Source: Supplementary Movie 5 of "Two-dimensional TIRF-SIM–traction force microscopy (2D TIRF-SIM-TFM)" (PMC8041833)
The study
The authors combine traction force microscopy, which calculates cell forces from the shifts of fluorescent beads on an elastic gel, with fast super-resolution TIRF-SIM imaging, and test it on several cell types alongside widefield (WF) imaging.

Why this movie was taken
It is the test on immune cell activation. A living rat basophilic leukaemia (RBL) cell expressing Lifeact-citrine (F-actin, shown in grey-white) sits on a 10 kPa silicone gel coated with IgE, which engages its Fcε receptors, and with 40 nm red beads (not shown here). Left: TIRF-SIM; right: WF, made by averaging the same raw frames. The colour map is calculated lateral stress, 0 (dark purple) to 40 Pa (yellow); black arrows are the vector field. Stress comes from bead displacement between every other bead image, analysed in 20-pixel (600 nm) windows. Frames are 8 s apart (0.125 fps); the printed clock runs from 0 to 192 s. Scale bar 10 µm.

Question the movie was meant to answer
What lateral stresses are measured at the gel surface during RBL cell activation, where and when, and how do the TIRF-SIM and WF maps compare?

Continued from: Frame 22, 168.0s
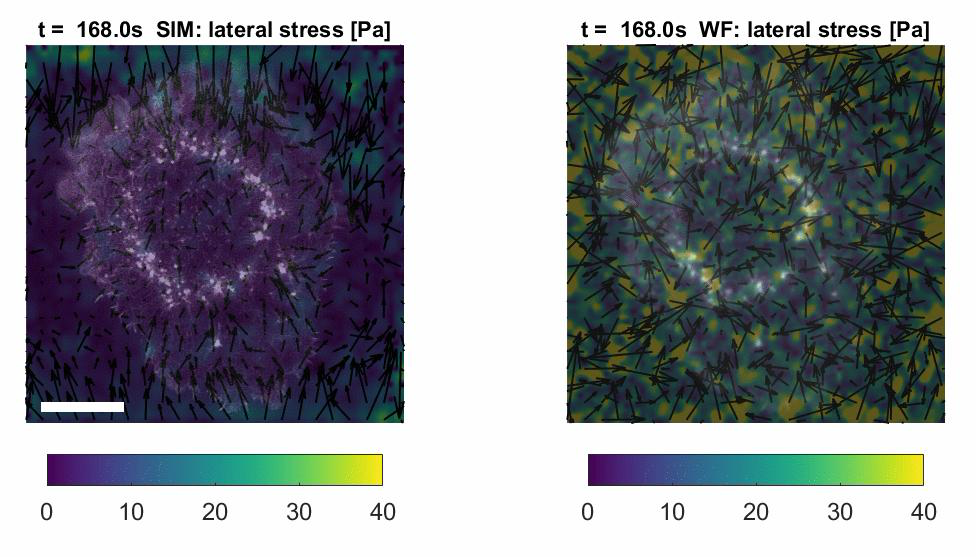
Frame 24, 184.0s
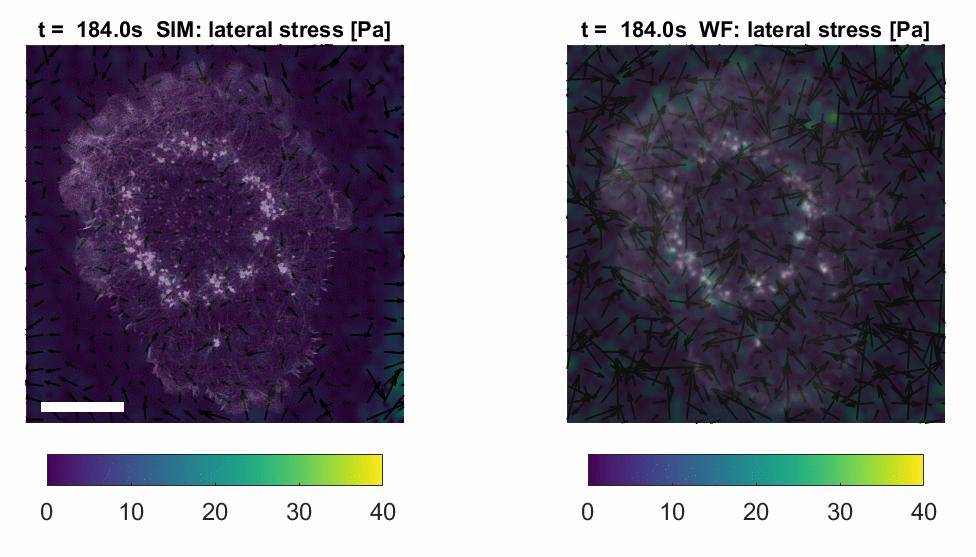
The RBL cell ends this interval with almost no measurable shear beneath it, while its actin ring stays intact. At 176 s the TIRF-SIM stress again saturates along the upper border and rises along the lower one, with vectors converging from bare gel, while WF is heavily saturated. By 184 s both maps have quieted together as the bead images regain contrast. This second strong inward wave, decaying toward the cell and leaving the ring unchanged, strengthens the case for focus or bead-image distortion over contraction.

In the clean SIM map, even the upper-ring site falls to roughly 5 Pa or less, so any pull there is not held to the end. If displacement is measured against the last image, a map this close to the end should be near zero, and steady tension on the puncta could go unseen. WF's hotspots on the right-hand and lower-left puncta vanish while those puncta persist.

The upper-left lamella resolves into scalloped, actin-rich lobes, and the small right-flank lobe persists. Branched-actin protrusion or ruffling would give this shape, probably with little load on the gel, though sharper focus helps to reveal the detail.

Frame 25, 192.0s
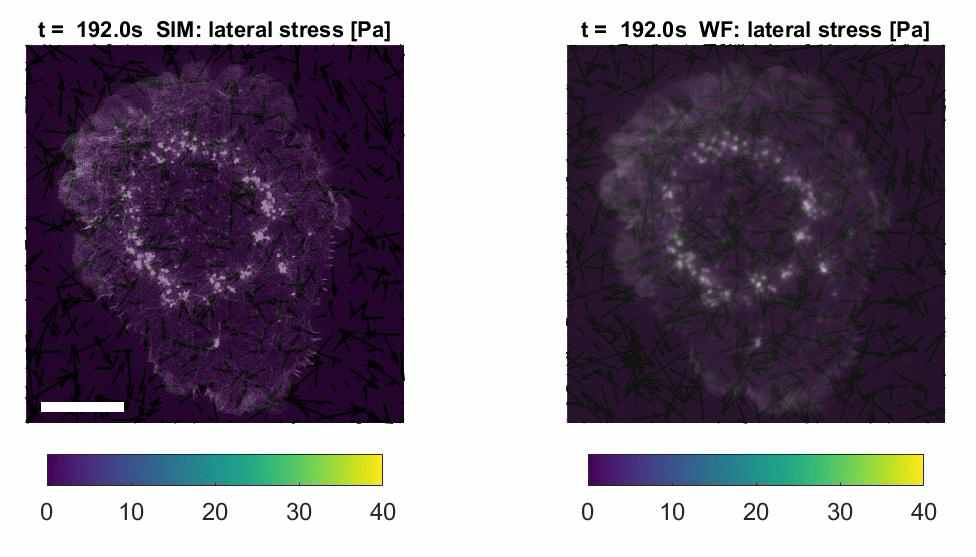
The RBL cell keeps its actin-puncta ring and scalloped upper-left lobes to the end, with little edge movement in this last interval. The upper-left edge and the right-flank lobe hold their outward positions, so a passing focus change is less likely to explain them; actin-rich protrusion or ruffling remains the better guess.

Both stress maps drop to an almost uniform zero, over cell and bare gel alike. A cell letting go could not silence WF's noise on empty gel. The bead shifts through the series fit a comparison with this last image, so it is probably the reference and reads zero by definition. The long, disordered arrows then show tiny residuals rescaled, not forces.

Across the movie, the ring stays put: its inner edge shifts by less than half a micrometre, while RBL actin waves on glass closed the centre at about 12 nm/s (PMC6405992), which would be over 2 µm in this time. The ring outlasts every load patch measured by TIRF-SIM. Weak shear near its puncta remains plausible, but the strongest stresses often lay on bare gel. WF's noise hid forces of this size, and activation-driven contraction is not established.

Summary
This RBL cell is already spread on IgE-coated gel at 0 s. In mast cells generally, engaged Fcε receptors signal through Lyn and Syk to reorganise actin. Here Lifeact shows a ring of actin puncta around an actin-poor centre, surrounded by a fibrous lamella. In RBL cells on IgE-coated glass, similar puncta are Arp2/3-rich vortices and asters that border an actin-cleared centre (PMC6405992), so the same identity is probable here. The ring holds its place to 192 s, its inner edge shifting by less than half a micrometre.

The lamella is the moving part. Actin on its upper side flows inward, at roughly 20-35 nm/s near the edge in the first minute and more slowly later, while the lower and right sides are nearly still. The upper-left lamella loses about a third of its Lifeact signal by 32-48 s, then brightens and extends. A left-flank lobe protrudes about 1 µm by 72-80 s and draws back, and a right-flank lobe appears by 160 s.

TIRF-SIM load is patchy: at the upper margin and right flank at 0-24 s, near the lower-left ring at 40 s, and at ring sites and over the left lobe at 72-96 s. Strong border-led waves at 136 and 176 s coincide with loss of bead contrast, so they probably reflect focus or bead-image distortion. Myosin and adhesions were not labelled.

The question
The movie answers this partly. TIRF-SIM reports mostly 0-25 Pa beneath the cell, with local peaks of 35-40 Pa (0-40 s). Median stress under the cell never clearly exceeds that on bare gel. The best candidates for cell-generated shear are patches of about 20-30 Pa at the upper and inner left ring at 72-96 s, when nearby gel was often quiet. WF scatters high values over cell and bare gel (0, 40, 72-88 and 160 s), usually when bead contrast is poor, so TIRF-SIM clearly gives the cleaner map. Without a cell-free control, its accuracy is unproven.

Timing is uncertain. Bead positions fit displacement measured against the 192 s image, so both maps must approach zero there, and tension held to the end cannot be seen. SIM stress also falls as the bead images sharpen. The decline is therefore not evidence of relaxation, and activation-driven contraction is not established.

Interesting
The puncta ring outlasts every load patch and neither opens nor closes. In RBL cells on glass the actin-free centre opened at about 81 nm/s and closed at about 12 nm/s (PMC6405992), so this cell may have been caught in a pause between the two. I am confident the ring is still but unsure of the stage, because contact time is not given. Longer imaging from landing, with Arp2/3 and myosin II labelled, would test it.

Protrusion and retrograde flow are confined largely to the upper and upper-left lamella, whose edge at its most active places lies roughly 1-2 µm further out by 136-152 s than at 56 s. Two weak load patches appear over the left-flank lobe as it swells and fade as it retracts. Flow dragging on new contacts could link them, but this is one event in a noisy map. Arp2/3 inhibition and an adhesion marker, with focus lock, would test it.

The ring encloses an actin-poor centre throughout. In RBL cells on glass, secretion-associated Annexin V staining gathers within the ring of actin patterns (PMC6405992), but no granules are visible here, so that link is a guess. Imaging VAMP8-pHluorin or Annexin V with Lifeact would show whether exocytosis concentrates there.

